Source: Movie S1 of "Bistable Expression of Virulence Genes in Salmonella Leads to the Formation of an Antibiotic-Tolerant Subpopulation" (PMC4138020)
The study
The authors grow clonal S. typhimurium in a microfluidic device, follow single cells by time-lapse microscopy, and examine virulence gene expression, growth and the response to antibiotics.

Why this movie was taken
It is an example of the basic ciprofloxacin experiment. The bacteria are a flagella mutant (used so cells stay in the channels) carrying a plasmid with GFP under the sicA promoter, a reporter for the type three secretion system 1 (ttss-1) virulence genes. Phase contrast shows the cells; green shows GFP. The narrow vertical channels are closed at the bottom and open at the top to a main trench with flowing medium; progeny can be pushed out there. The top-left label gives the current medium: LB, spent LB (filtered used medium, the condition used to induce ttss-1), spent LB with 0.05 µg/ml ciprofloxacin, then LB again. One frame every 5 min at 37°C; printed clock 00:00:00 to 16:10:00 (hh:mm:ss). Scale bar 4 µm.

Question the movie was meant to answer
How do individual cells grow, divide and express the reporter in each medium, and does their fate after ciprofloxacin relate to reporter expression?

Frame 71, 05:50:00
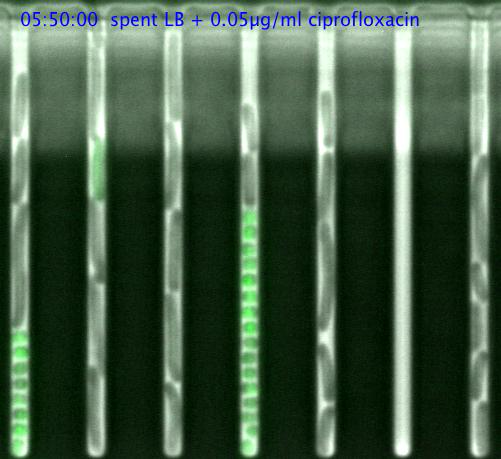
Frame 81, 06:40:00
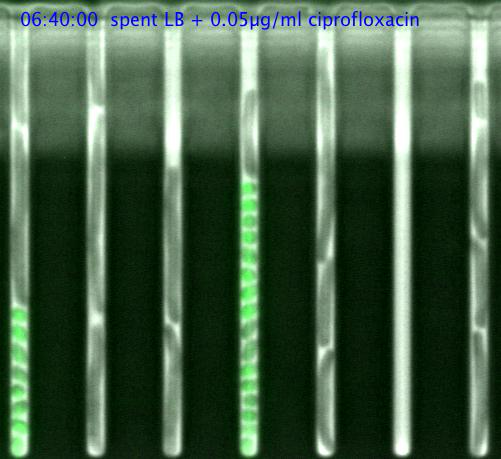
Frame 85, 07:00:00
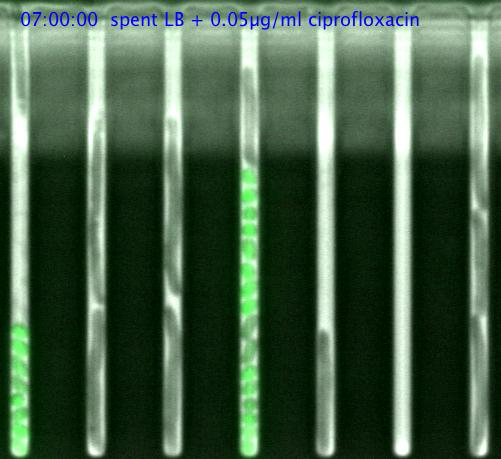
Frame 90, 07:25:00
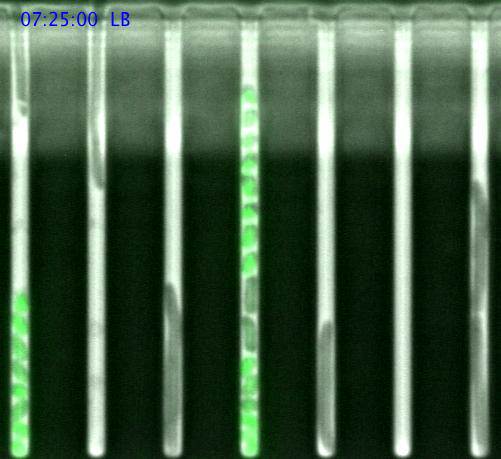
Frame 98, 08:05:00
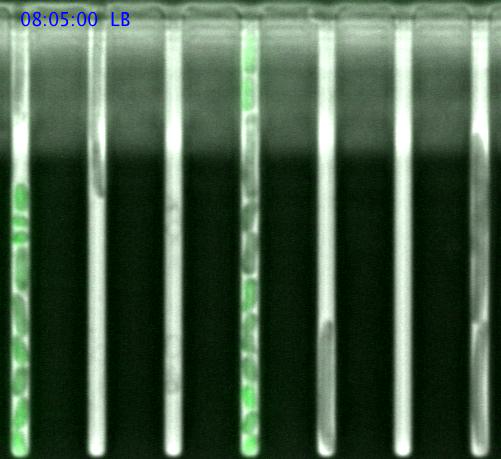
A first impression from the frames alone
Cells already dim during ciprofloxacin become the first founders of recovery. Seen in frames: during drug treatment a few inner cells are darker than the rest (frames 78-85), although the file extends only about 10% from 05:50 to 06:40. After LB returns, dim cells in this region lie lengthwise (frame 90), elongate and divide first, while the brightest cell lags by about an hour. Inference: the route to recovery may be set before drug removal. An intermediate state, positive enough to survive but already leaving the programme, could be best. Dimming with little file growth hints at locally concealed growth, lower earlier synthesis or some loss of GFP.

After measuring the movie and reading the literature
Two dim sister survivors grew during the antibiotic
In one nearly stalled file of 16 antibiotic-surviving Salmonella, two dim sister cells kept growing during the drug and were first of the cells that could be ranked to divide afterwards, but this lead was absent in the other file where division order could be read.

The decisive test, recovery lag against GFP over many survivors, could not be run here. Dim cells divided first in one of the two files whose order could be read, so the general claim is not supported. What remains is a well-seen event in one lineage.

Salmonella expressing the ttss-1 virulence genes grow slowly and tend to survive ciprofloxacin. In one surviving file of 16 cells I tracked each cell by its rank in the closed channel. Two dim inner cells are sisters from a division at 05:25; before the drug their mother was dimmer than the cells above it, though not than those below. In drug the pair lengthened from 33 to 52 pixels, while the cells beneath went from 89 to 90 and those above from 128 to 150. The file's small overall extension therefore hid local growth. Their total GFP did not fall but its concentration did, which points to dilution; one sister also made the least new GFP of all 16, so lower synthesis probably contributed. After LB returned they were about 40 pixels long by frame 90 and the first seen to divide, at about 08:00 and 08:10. A very bright cell was undivided at 09:25.

Several measurements go against a rule. A bright cell grew fastest of all in the drug. The next dimmest cell divided after brighter neighbours, and a brighter cell divided within minutes of the pair. Eight bright cells nearer the exit were flushed out before dividing. In channel 1 a bright cell divided first and the dim ones later. Neither GFP at drug end nor drug-phase growth significantly predicted LB elongation in any file. Without the pair, brighter cells in channel 4 actually grew more in the drug.

Movie S2 has one comparable file of eight cells. Two adjacent dim cells again grew fastest in drug, by a small margin (0.66-0.67 against 0.57 doublings per hour), but ranked third and sixth in elongation afterwards.

I infer that survivors differ in how strongly they are arrested, and that growing ones dilute the reporter. The growth-GFP correlation is partly arithmetic and is absent in channel 1. The cause of the milder defect, and any effect on lag, are untested.

The source reports GFP, growth and survival, and Fig 1B displays division times, but that analysis followed only bottom cells. The GFP-growth trade-off in pedigrees is known, as are growth histories of E. coli ciprofloxacin persisters. This is a modest new case of a known kind.

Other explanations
Lower promoter output in the pair, alone or together with growth: 20-25%; for, cell 8's smallest total gain; against, cell 7's gain (+0.37) is ordinary.
GFP loss or bleaching: 5%; most neighbours brighten under the same light and the pair's total GFP did not fall.
Projection or orientation artefact: 5-10%; dark area also rises, but tilt makes the axial growth rates uncertain.
Chance, for the recovery lead: about 50%; one sister pair, not independent, channel 1 against, bright cells above censored.
Position in the channel: weak; static cells lie on both sides of the pair.
Resistance mutation: not tested for this pair; the paper's re-exposure experiment speaks against it for survivors in general.

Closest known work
Nearest: PMC4138020 (source, opened): T1+ slow cells survive the drug, same material; it analyses survival of bottom cells. PMC3145796 (passages read): sicA-gfp level correlates negatively with division in pedigrees (rho -0.747), off-switching rare; no antibiotic. PMC12074638 (passages read): E. coli ciprofloxacin persisters grew before treatment, were arrested in drug, then resumed; continued growth in drug was seen with ampicillin. PMC6414640 and PMC12172483 (abstracts only): persister filamentation; reporters, growth and survival in single cells.
Left as new: an inner T1+ sister pair growing in low-dose ciprofloxacin while most of its file is static, with a small-margin counterpart in S2. My searches found no paper relating SPI-1 reporter level to recovery lag among T1+ survivors.

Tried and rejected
GFP early in drug versus drug growth and LB elongation: rho 0.16 and -0.16 in channel 4; 0.43 (p 0.29) and -0.57 (p 0.14) in channel 1. Without the pair, early GFP versus drug growth in channel 4 turns positive, rho 0.67, p 0.009: brighter cells grew more, opposite to a simple rule; the bottom cells, poorly measured at the curved end, are included in that test. In S2, early GFP versus drug growth -0.52 (p 0.18), GFP at drug end versus LB elongation -0.50 (p 0.21). Many correlations were tried without multiple-test correction. Tracking of channel 4 fails from frame 94, so divisions were read by eye.

